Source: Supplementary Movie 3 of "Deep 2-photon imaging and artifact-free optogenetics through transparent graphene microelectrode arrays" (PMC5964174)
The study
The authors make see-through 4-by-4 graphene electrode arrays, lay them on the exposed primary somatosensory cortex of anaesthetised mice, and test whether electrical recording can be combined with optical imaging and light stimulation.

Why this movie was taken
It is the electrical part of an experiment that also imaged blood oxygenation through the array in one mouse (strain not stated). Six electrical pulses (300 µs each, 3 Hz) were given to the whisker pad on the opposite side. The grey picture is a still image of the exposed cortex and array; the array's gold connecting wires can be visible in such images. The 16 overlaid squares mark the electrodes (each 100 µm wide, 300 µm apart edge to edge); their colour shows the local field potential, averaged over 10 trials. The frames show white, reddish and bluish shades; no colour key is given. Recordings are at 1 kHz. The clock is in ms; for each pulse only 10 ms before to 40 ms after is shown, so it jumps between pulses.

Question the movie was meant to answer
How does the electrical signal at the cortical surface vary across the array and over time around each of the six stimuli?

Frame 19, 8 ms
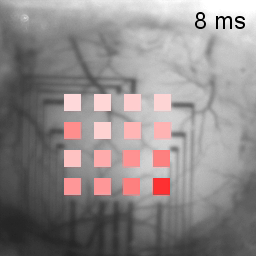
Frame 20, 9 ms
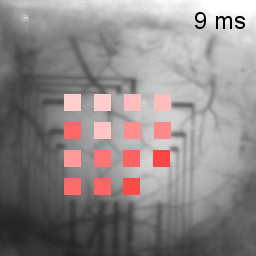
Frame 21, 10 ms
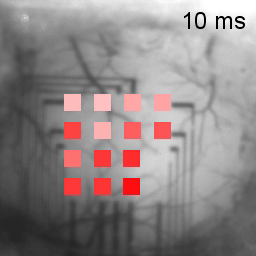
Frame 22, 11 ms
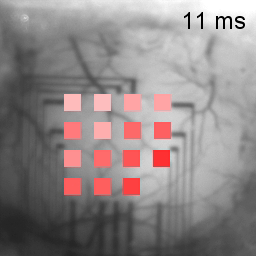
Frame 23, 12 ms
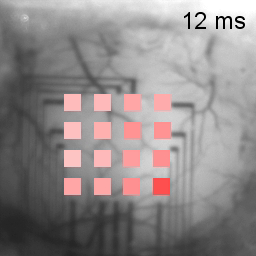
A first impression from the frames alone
The first and second cortical phases recover differently: the largest reversal follows a sixth first phase smaller than the first. Seen: near-row first phases fall to about half after pulses 2-3 and recover to about three quarters of the first by pulse 6, if shade is linear. The reversal is about 45-55% of scale at the corner after pulses 1, 4 and 5, masked or absent after pulse 2, late and partial after pulse 3, then over 80% after pulse 6 (frame 293). Known: in rats, blocking inhibition leaves the first surface wave unchanged and enlarges the later one (PMC5312787). Inference: the input and the superficial or recurrent stage may adapt separately, with inhibition weakening or excitation growing late in the train. A change of anaesthetised cortical state, or better alignment of the ten averaged trials, could give the same averages.

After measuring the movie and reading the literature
Whisker response fades, then returns later and broader
In one anaesthetised mouse, the averaged brain-surface response to six whisker-pad pulses lost its second (negative) half on pulses 2 and 3 and got it back later and broader, but the averages do not show that its two halves recover by separate mechanisms.

What cannot be tested comes first. The claim that two cortical stages adapt separately needs single trials, and preferably laminar recording or blocked inhibition. This experiment offers ten-trial averages from one mouse. The cause is therefore open.

A whisker-pad pulse evokes a positive surface wave, commonly tied to thalamic input and early excitation, then a negative wave whose later part depends on inhibition (PMC5312787). In the movie the negative wave is absent from the average after pulses 2 and 3 in 8 of 8 near-row electrodes. It is largest after pulse 6 in 7 of 8, but in only 11 of all 16, and on the six-electrode mean by just 5% over pulse 1. The first peak is lower at pulse 6 than at pulse 1 in 7 of 7 electrodes where this can be judged, about 79% on the six-electrode mean; the corner is off scale at both pulses. Fig. 7d shows the same course, so the pattern is real.

The claimed separation is weaker. The recovered first wave is lower but wider and about 3 ms later. By area it is larger than the first in 6 of 6 electrodes, and the negative area grows equally: the area ratio is 1.68 at pulse 1 and 1.72 at pulse 6, higher in only 4 of 6. Peak heights mislead here because any blur lowers a narrow peak more than a wide trough; 2 ms of blur moves the ratio from 0.70 to 0.94.

Two results go against my own reading. Timing scatter of the first response cannot by itself make the sixth: with total weight 1 it fits with R² 0.89 and too small a reversal, and 6 of 6 electrodes need more than 1. A synthetic jittered average passed the same test. Late responses must thus be longer or larger in single trials, or pulse 1 diluted by failures. Also, from pulse 5 to 6 the negative area grows (3.9 to 5.6) with no change in positive area, as separate adaptation would predict, although a 40 µV offset could equalise the peak ratios.

The paper plots these responses but does not discuss adaptation. Figs. 3 and 4, from another preparation, show trials ranging from strong to nearly absent. The nearest paper, PMC9270342, used almost the same train in rats and found little habituation under chloralose. What is left as new is the particular course in one mouse: early suppression, then late, broadened recovery.

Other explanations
1. The two stages adapt separately, with inhibition weakening or excitation growing (about 15%). Tests needed: single trials, laminar recording, local GABA-A block; none can be run here. For: on pulses 2-3 a positive wave stays while the reversal is gone (8 of 8 near-row electrodes); from pulse 5 to 6 first-phase area is unchanged (3.32, 3.29) while reversal area rises from 3.9 to 5.6 (6 of 6); pure scatter fails. Against: the pulse-6 area ratio equals that of pulse 1; a 40 µV offset can account for the 5-to-6 peak difference. PMC5312787 shows that less inhibition enlarges the later N1, not that a larger N1 means less inhibition.

2. Slow potential or baseline shift (about 10% as main cause; likely contributor). For: baselines shift by up to 0.18 between pulses; pulses 2-3 ride on slow positive shifts; pulse 5 fit improves from R² 0.95 to 0.99 with a constant. Against: 40-60 µV cannot erase a reversal of about 330 µV.

3. Chance state of ten trials as the main cause (about 10%). For: in the other preparation, responses range from full to nearly absent (3 of 6 trials weak), and Fig. 4 contrasts large, broad LFPs with weak, local ones, with many trials below 1000 µV and a group at 2000-3700 µV. Against: a loss on pulses 2-3 tied to pulse order.

4. Display or stimulus artefact (about 5%). Fig. 7d shows the same traces; the artefact lies at 2-4 ms. Off-scale squares do affect the corner.

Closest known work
Nearest: PMC9270342 (opened at passages). Rat forepaw, alpha-chloralose or isoflurane, 3 Hz for 2 s, six responses compared one by one (their Fig. 6, caption read only). Same: almost the same train and anaesthetic. Differs: under chloralose little habituation (ratio 0.72-0.93); above 1% isoflurane it falls below 50%; peak amplitude only in the passages read.

PMC5312787 (opened at passages): rat barrel cortex, the same two surface phases; P1 unchanged by bicuculline, later N1 larger and wider. No within-train comparison in the passages read.
PMC6449164 (opened at passages): mouse barrel units under urethane, 4 Hz triplets, strong adaptation; spikes, not surface phases.
PMC10388093 (opened at passages): rat paired forelimb pulses; second/first response ratio near 1 at 500 ms; early and late areas measured apart.
PMC8113387 (opened at passages): adaptation of L2/3 responses across whiskers.

Left as new: only the particular course in one mouse, with the reversal lost on pulses 2-3 and back by pulse 4, about 3 ms later and broader. Ten of ten searches found no report of this exact course, which is weak evidence because much older work is outside the open collection.

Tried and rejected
- Pure jitter of the pulse-1 response as the whole cause of pulse 6: rejected (R² 0.89 at total weight 1; 1.55 needed; synthetic control passed). My first draft leaned too much on the free-gain blur fit (R² 0.97, gain 1.5).
- Pulses 2-3 as jittered copies of pulse 1 or pulse 6: rejected, except that pulse 3 reaches R² 0.70 with an offset and 0.94 with an inverted copy plus offset and ramp, which is not physiological.
- Pulse 5 as pulse 6 plus a pulse-2-like wave: R² 0.98, but a constant does equally well (0.99), so not diagnostic.
- Seven-electrode mean including electrode 12: rejected, since its missing square was read as zero; repeated with six.
- Clock slip as the cause of the 3 ms delay: the artefact starts at 2 ms in every block and is deepest at 2 or 3 ms, so at most 1 ms.
- Values at 5-7 ms alike across pulses: on the artefact tail, not used.
- Far-row ratios: first phases too small.
- Movie 1 as a replication: no train.

